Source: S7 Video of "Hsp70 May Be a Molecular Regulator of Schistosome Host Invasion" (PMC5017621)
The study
The authors add chemical modulators of heat shock proteins and other compounds to cercariae, the free-swimming, tailed, skin-infecting larvae of the parasitic worm Schistosoma mansoni, shed from infected snails. They film swimming and settling behaviour in culture wells, with no host present.

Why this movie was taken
It is one of several tests of different Hsp70 modulators; this one uses VER-155008. Three labelled panels: filtered water (top left), 0.1% DMSO as solvent control (top right), and 100 µM VER-155008 (bottom centre). Plain transmitted-light microscopy, no fluorescent marker, 10× view. The focus is on the bottom of the well, so animals higher in the water are blurred or unseen. The related figure used about 1,000 cercariae in 1 mL per well of a 12-well plate. Clips were taken at approximately 10 min, 30 min and 1 h after treatment and joined; the printed clock (bottom right) gives time after treatment and jumps between clips. Camera recording was at 60 frames per second. No scale bar is given.

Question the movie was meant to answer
Do the distribution, movement or form of the cercariae differ between VER-155008 and the two controls, and does this vary with time?

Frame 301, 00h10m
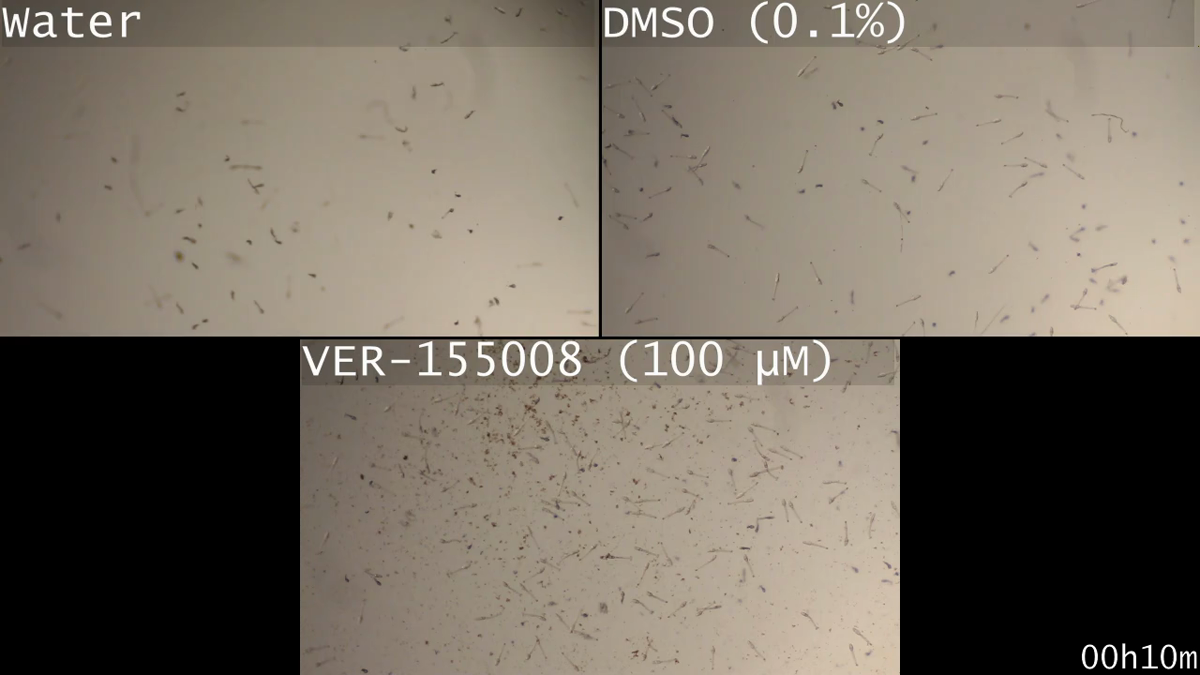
Each animal is a cercaria: a muscular head, carrying the gland cells used to enter skin, and a long forked tail whose striated muscle drives swimming on a non-renewable glycogen store (PMC2632657). It normally alternates bursts of tail beating with passive sinking, which keeps it where a host might pass. VER-155008 binds the nucleotide pocket of Hsp70, the chaperone that folds and refolds proteins (PMC3827032). The test is whether blocking it changes this swimming or pushes larvae toward settling and host-entry behaviour.

At 10 min the wells already differ. In water, few extended larvae lie in focus; most sharp ones are short and dark, and several blurred ones lie outside the focal plane, either suspended or resting on a surface at another level. In DMSO more larvae lie extended, many with straight tails, so solvent or uneven distribution may account for some settling. With VER-155008 extended larvae are most numerous, roughly twice as many as in DMSO, which would fit reduced swimming or a chance gathering in this one field. The densest patch there is fine granular material rather than larvae, perhaps precipitated drug, secretions or debris. Most larvae whose outline is clear keep their tails. One still frame cannot separate paralysed larvae from resting or crawling ones.

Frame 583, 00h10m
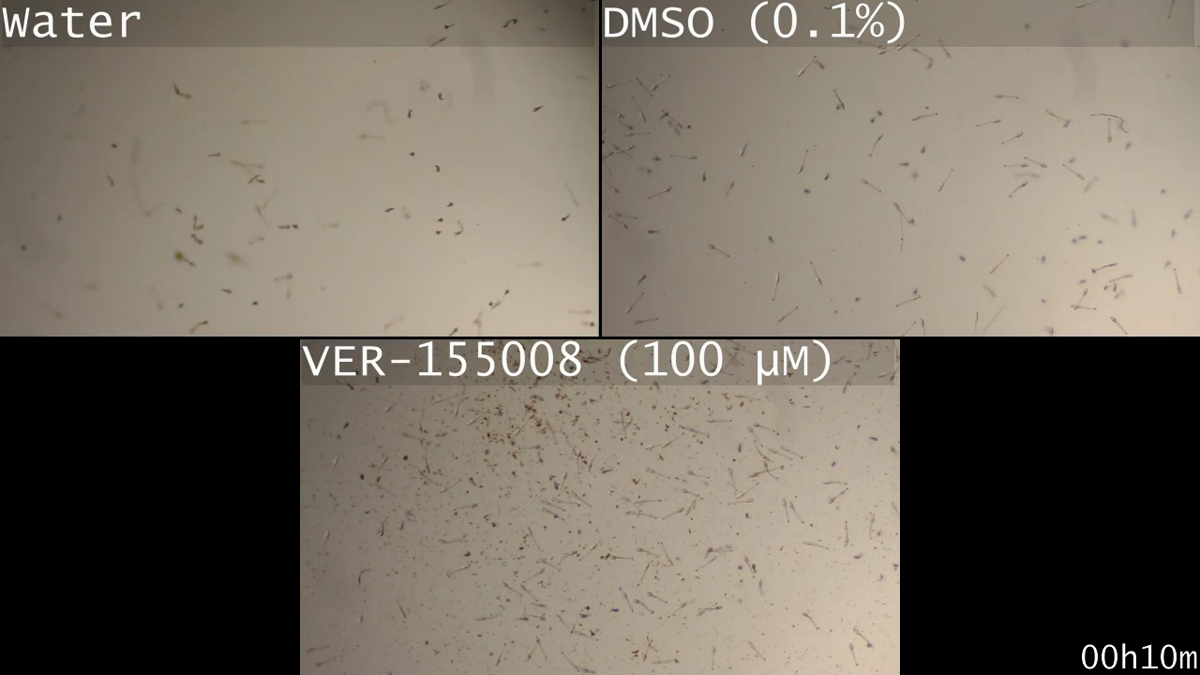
At 10 min, VER-155008 has not paralysed the population: about 40 larvae in view are moving, close to the number in water and a little below DMSO (about 50). What sets the treated well apart is the company they keep, roughly 90 extended larvae that hold position and angle over these few seconds (if playback is real time), against some 40 in DMSO and about ten in water. Tail and body muscle therefore still work in many treated animals, while a larger share of those in view lies still.

The DMSO larvae show the same split, many straight ones staying put beside compact, dark ones that shift or turn, so stillness alone is not specific to the drug. In water, most sharply focused larvae move or re-form as short, bent or straight shapes, which fits active tail flexing and turning.

The still treated larvae could be affected through neuromuscular signalling, through an off-target effect, or simply be resting. Several blurred larvae in water also hold both position and focus. A suspended larva that was not swimming should sink, so these probably rest on a surface outside the focal plane. The dense treated patch is mostly unmoving granules, so it overstates larval crowding.

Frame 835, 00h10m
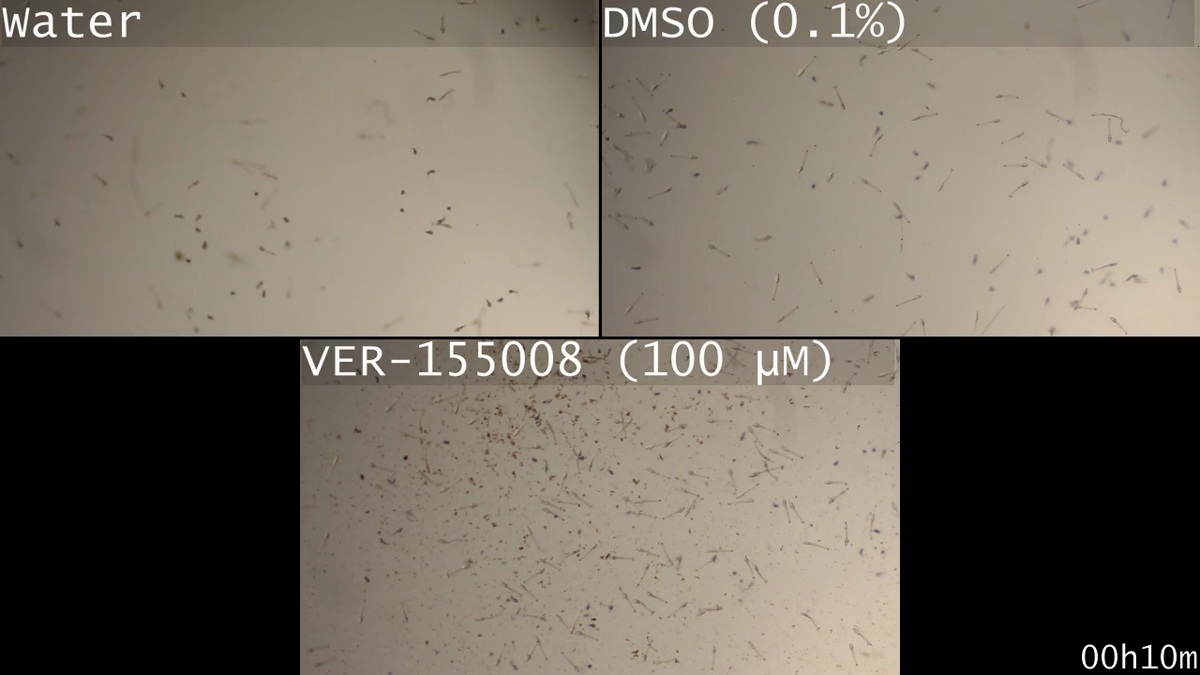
The cercariae in all three wells carry on in short bursts separated by rests. In water, nearly every sharply focused larva takes a new position or posture, and one goes from crisp to blurred almost on the spot, so it probably rose off the bottom. Between bursts many larvae stay short, dark and still, which fits bodies raised or held end-on better than continuous fast beating.

In DMSO, a larva near the edge of the view blurs, turns, then slowly sharpens again at nearly the same place. That would fit a brief lift followed by passive sinking, so this solvent-exposed animal can still drive its muscles, although most straight neighbours stay put.

With VER-155008, most extended larvae keep their position and angle, but dozens of dark ones turn and shift among them, and several smear out of focus and come back as compact bodies nearby. Treated larvae can therefore still make brief lifts. Their relocations look slightly less frequent per active larva than in the controls, a difference too small to interpret from one field.

A faint curved shape recurs at the same place in all three panels, so that fixed blur is optical, not a suspended larva.

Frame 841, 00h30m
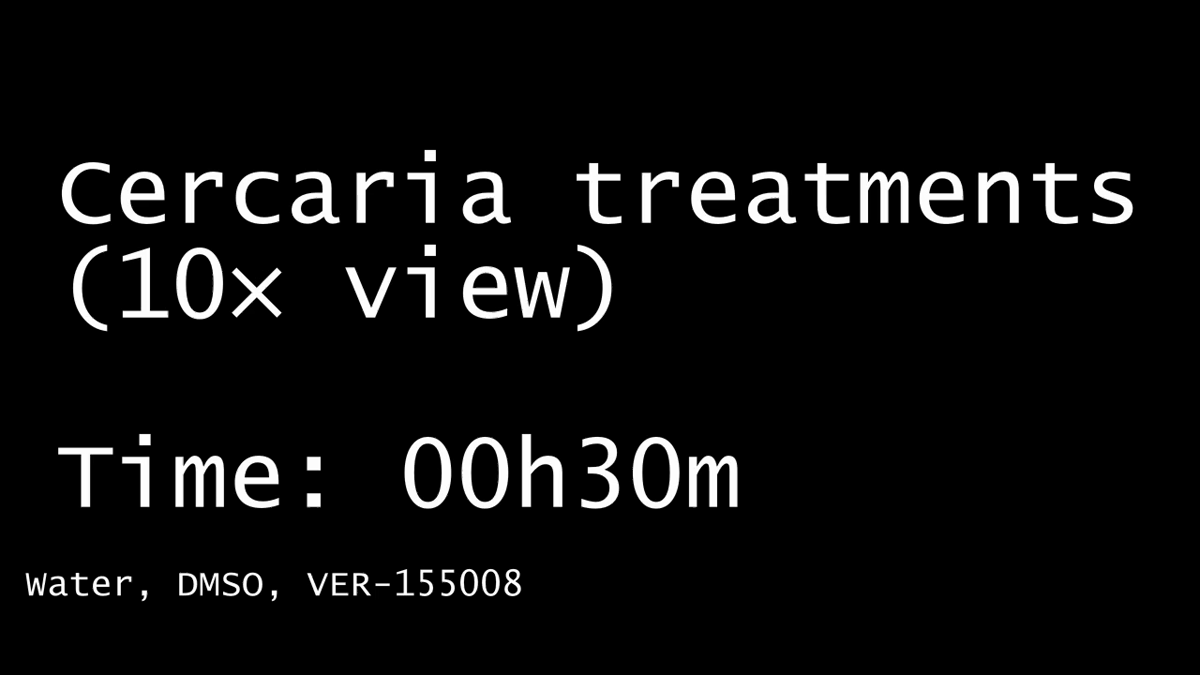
The cercariae are out of view here: a title card marks the jump from the 10 min clip to the 30 min clip, so about 20 minutes of their response went unrecorded and nothing can be said about how it unfolded. They were last seen with water larvae mostly active, DMSO larvae mixed, and about 40 active VER-155008 larvae scattered among a larger number lying extended and still.

The gap is long enough to separate some explanations. If the drug is still acting on muscle or nerve, or if protein damage builds up while Hsp70 is blocked, the treated larvae that still moved should probably become still too. If the early stillness was a passing shock from dosing or mixing, treated and DMSO larvae should resume swimming and leave the bottom. Tail loss would instead suggest a step toward the skin-stage form, or simply damage.

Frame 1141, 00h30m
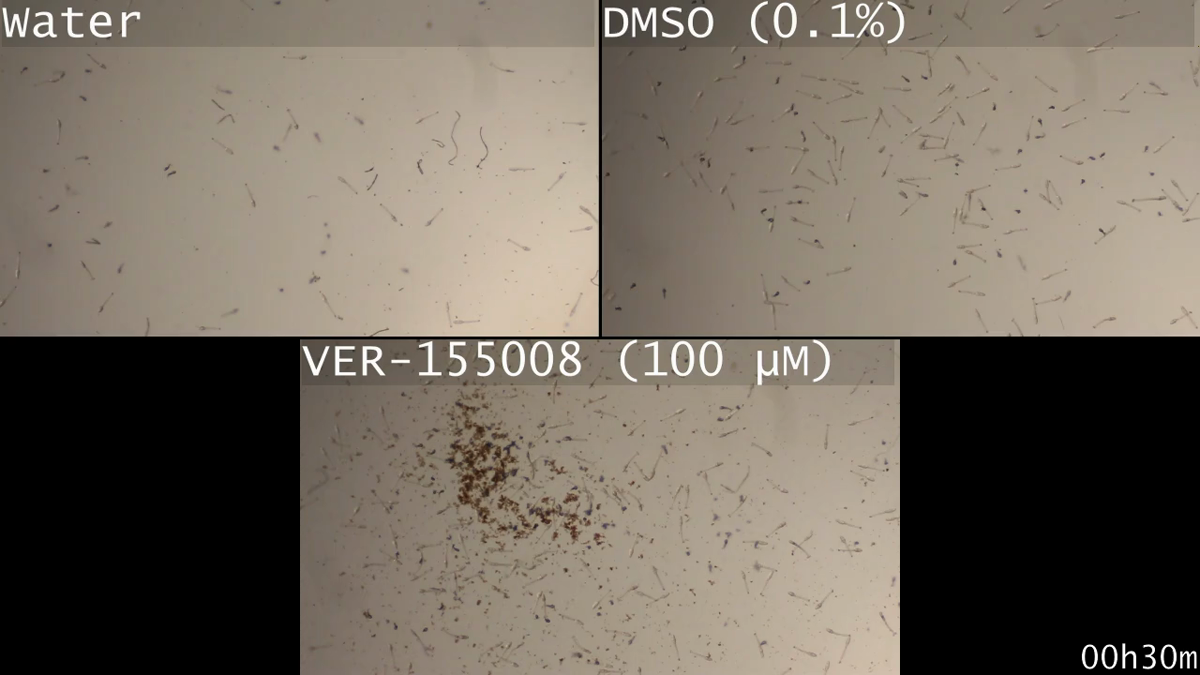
The VER-155008 larvae have not cleared the bottom after 30 min: many still lie extended across the well, which weakens the idea of a brief dosing shock followed by full recovery. Most with a clear outline keep a straight tail behind the head, so there is no sign of mass tail shedding, and the drug is not visibly driving the whole population toward the tailless, skin-stage form. The dense patch is mostly dark, granular clumps, probably aggregated debris, secretion or precipitate, although contracted larvae or detached heads could be hidden among them.

The controls narrow the contrast. DMSO larvae are also plentiful on the bottom, many of them straight, and water now has scattered extended larvae too, probably resting between swimming bouts. An extended posture is therefore not specific to Hsp70 inhibition. This is the first view after the gap, so whether the treated minority still contracts must wait for movement within this clip.

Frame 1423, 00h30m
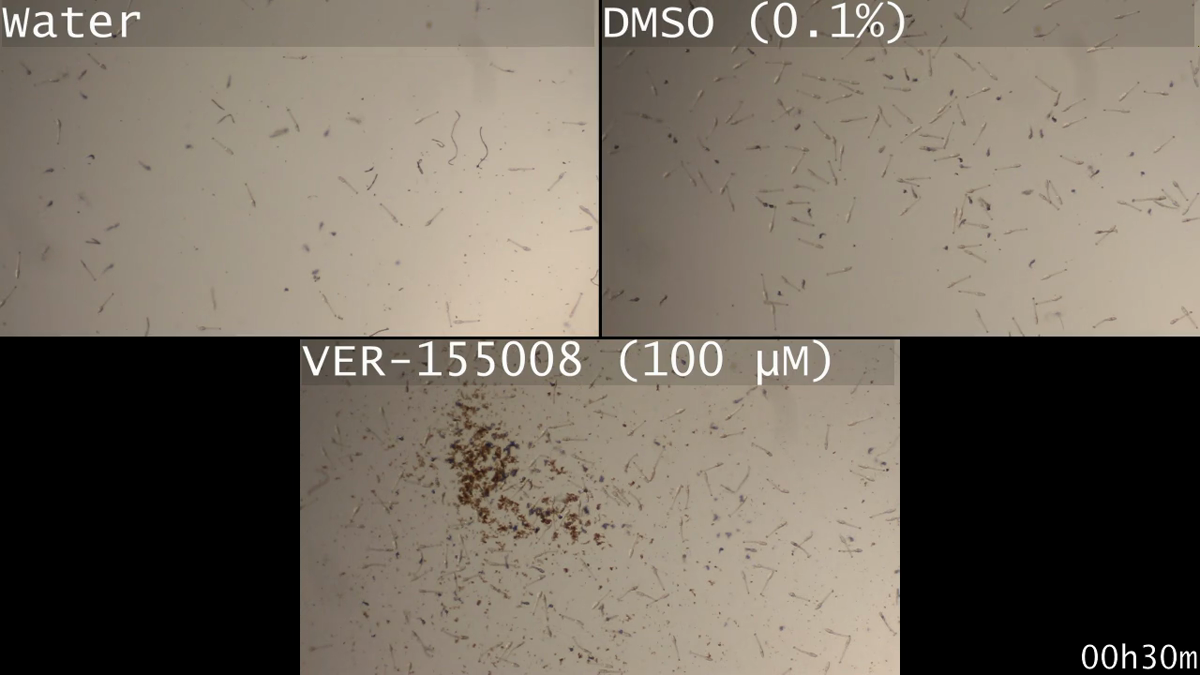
Many VER-155008 larvae can still contract at 30 min. About 60 dark, compact ones in view bend, shift or lift, including a group among and beside the dense granular patch, while the pale, extended larvae around them keep their place and angle. That is as many as in DMSO (about 54) and more than in water (about 26). The prediction that continued Hsp70 block would silence the remaining movers by now therefore fails in this view. Extended, still larvae are also about as numerous in DMSO, so at this time the fraction active under the drug cannot be told from either control.

DMSO larvae show the same split. Most straight animals lie still, but compact, dark ones scattered among them bend, lengthen or relocate, probably by body and tail contractions or by raising the body off the bottom. Many extended water larvae now hold position too, although others shift or leave focus, so the control is quieter than at 10 min, perhaps through longer rests, lower energy use or a different sample of larvae. The granules of the dense patch do not change shape, consistent with inert material that active larvae happen to lie within.

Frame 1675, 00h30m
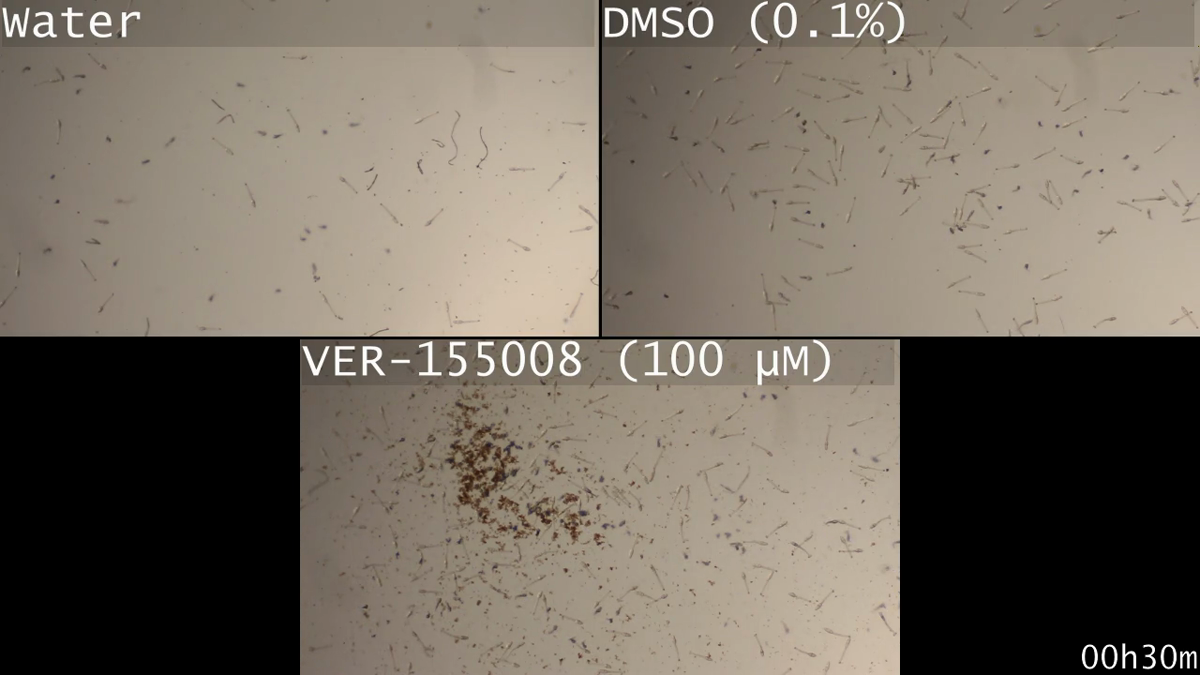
The larvae in all three wells stay split between rest and activity, and much of the activity that can be followed is local, mostly within about a body length between short bursts. In DMSO, a compact, dark larva beside a cross of motionless ones shifts slightly and ends paler and longer. Another bends and turns almost on the spot, and others smear briefly out of focus and settle nearby. This mixture would fit tail-driven hops with pauses in between; creeping on the suckers is possible but not resolved here. Their straight neighbours barely move.

Under VER-155008 the same thing happens: dozens of compact, dark larvae keep shifting, some between and beside the granular clumps, and a few blur and resharpen, while most extended ones hold their angle. Both contraction and brief lifts therefore persist. In water, several extended larvae rest too, while others leave or enter view.

Some dark larvae show a short, curved tail behind the head, so many of them are probably whole animals contracted or seen partly end-on rather than detached heads, although this focus cannot exclude a few tailless bodies.

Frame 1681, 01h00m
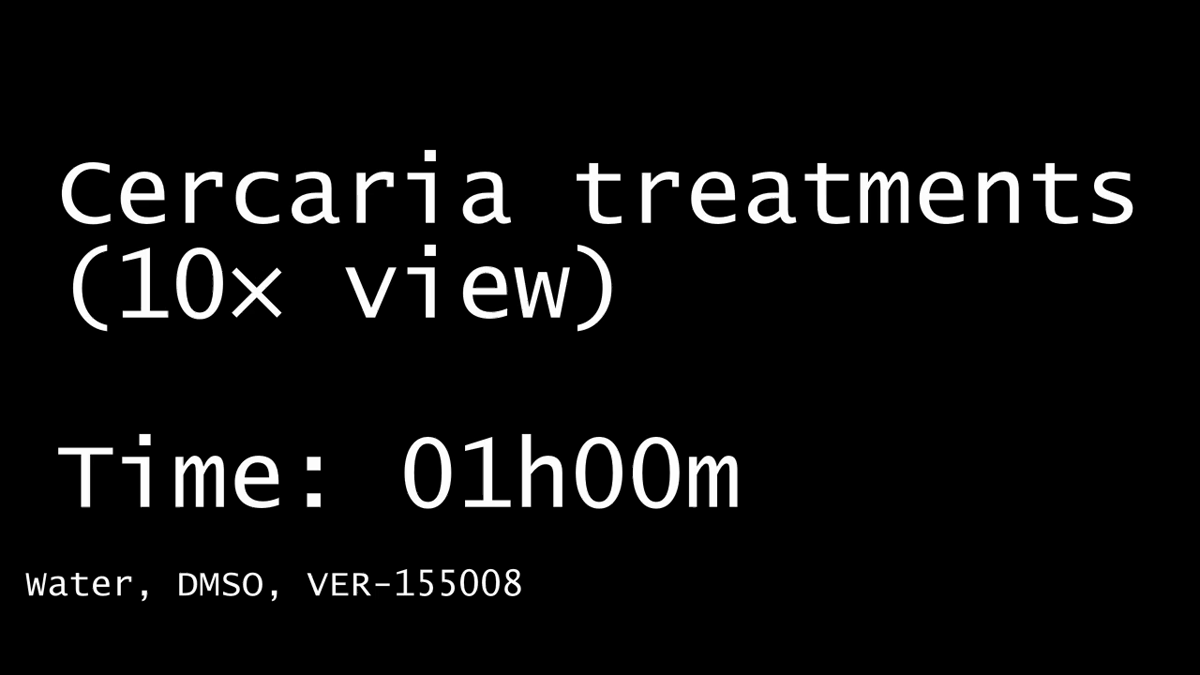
The larvae are out of view again: a title card marks the jump to the 1 h clip, so roughly another 30 minutes of their response went unrecorded. At the end of the 30 min clip, VER-155008 larvae lay extended around the dense patch, most with tails attached, with dozens of active ones among them; DMSO looked similar without the granular material, and water larvae were sparser.

The 1 h clip can test whether a drug effect deepens. If Hsp70 block lets protein damage accumulate, or the compound is slowly toxic, the contracting larvae should probably fall still or lose form while the controls do not. If instead all three wells grow quieter together, longer rests or falling energy reserves would explain it better. A cleared bottom would suggest recovery, although with focus on the bottom any swimmers higher up are missed in every well.

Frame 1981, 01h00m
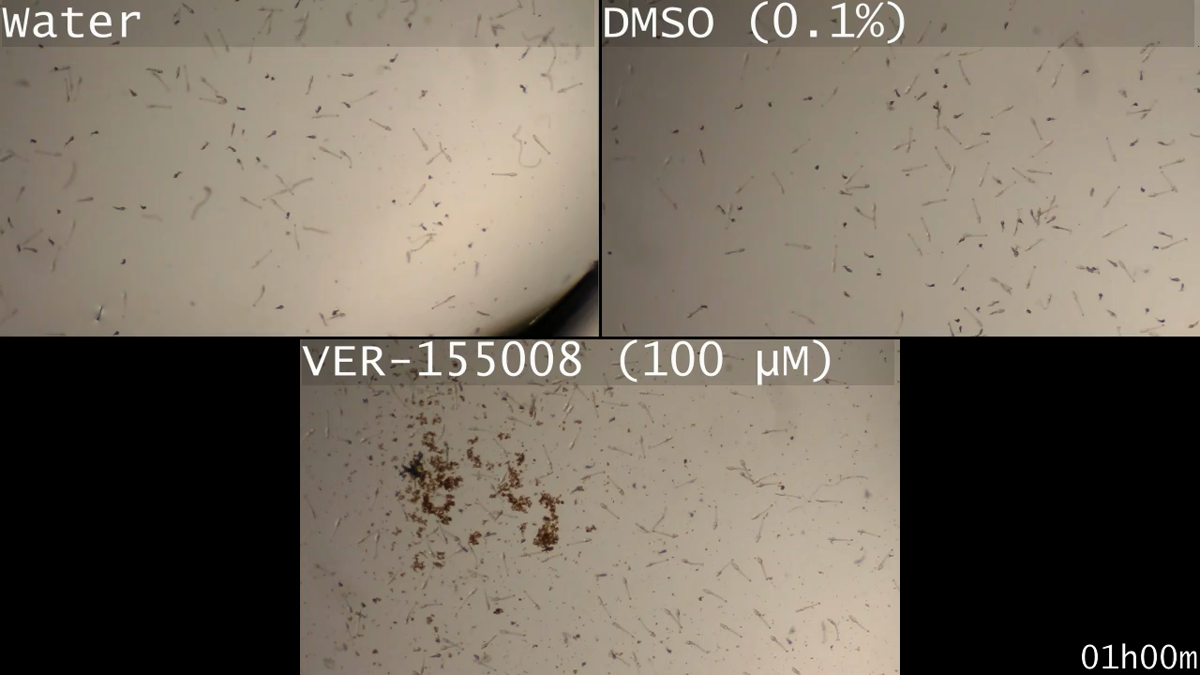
After an hour, the VER-155008 larvae still crowd the bottom, so there is no sign of recovery that cleared it. They have not visibly broken down either: many still have a distinct head and a straight, attached tail, which argues against widespread disintegration or mass tail shedding. Retained form does not show that they are alive.

The water control has moved toward the treated picture, with many more extended larvae settled alongside short, dark ones. Longer rests or falling glycogen could explain this, but the view now includes the well wall, so it may sample a more crowded region. DMSO larvae also remain plentiful, both extended and compact. Settling with age or handling therefore probably contributes in every well, and bottom density is now a weaker measure of Hsp70 inhibition.

The granular clumps persist only in the drug well, which fits precipitate or drug-induced secretion, although debris remains possible. Whether the treated larvae still contract must wait for movement in this clip.

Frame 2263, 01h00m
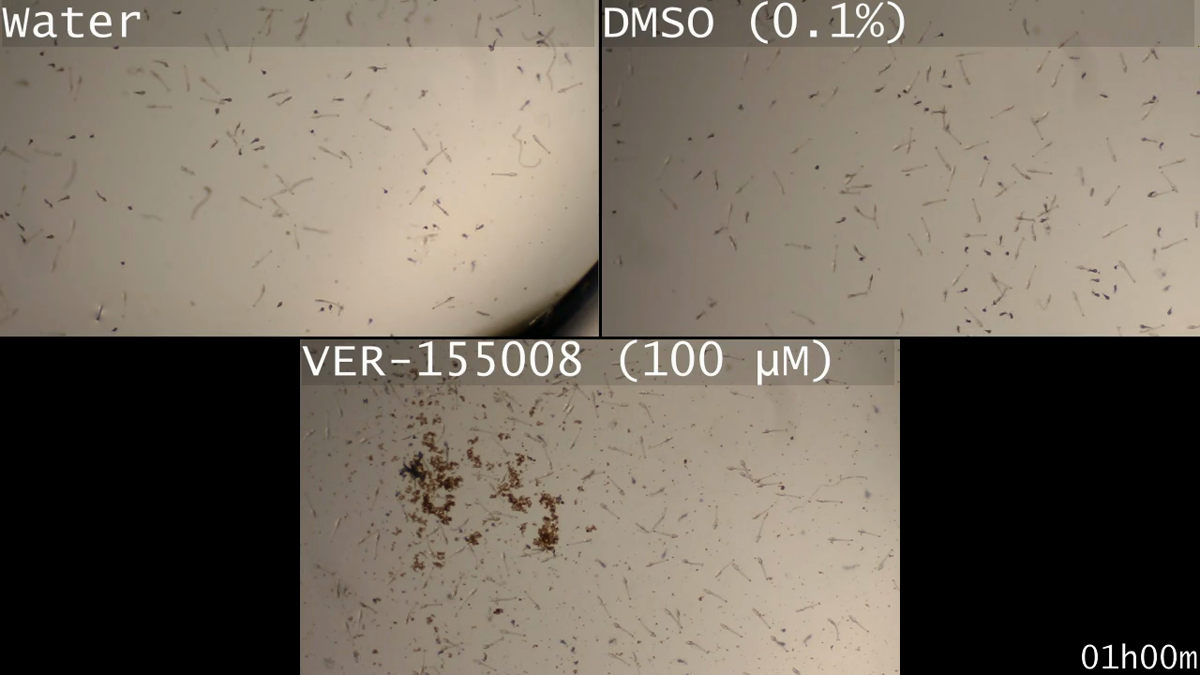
At one hour many VER-155008 larvae can still contract: about 50 short, dark ones spread through the view, including some at the clumps and in the sparser areas, change outline or place, while most pale, extended neighbours keep their position and angle. The prediction that prolonged Hsp70 block would silence the remaining movers by now is therefore not supported, although the still larvae could be paralysed, resting or dead.

Activity is highest in DMSO, where about 75 larvae move. Compact, dark ones repeatedly bend, turn and shift by about a body length, and a loose cluster keeps rearranging around straight larvae that barely move. Some blur as they shift, so brief lifts off the bottom probably account for much of this, with creeping a possible addition. In water, about 60 larvae move, including dark ones near the well wall that turn and re-extend beside motionless ones.

Water has moved toward the treated picture in settling, but both controls now show somewhat more active larvae. The drug may lower the fraction moving; it does not abolish contraction. The difference is modest for one field per well, and Hsp70 specificity remains untested here.

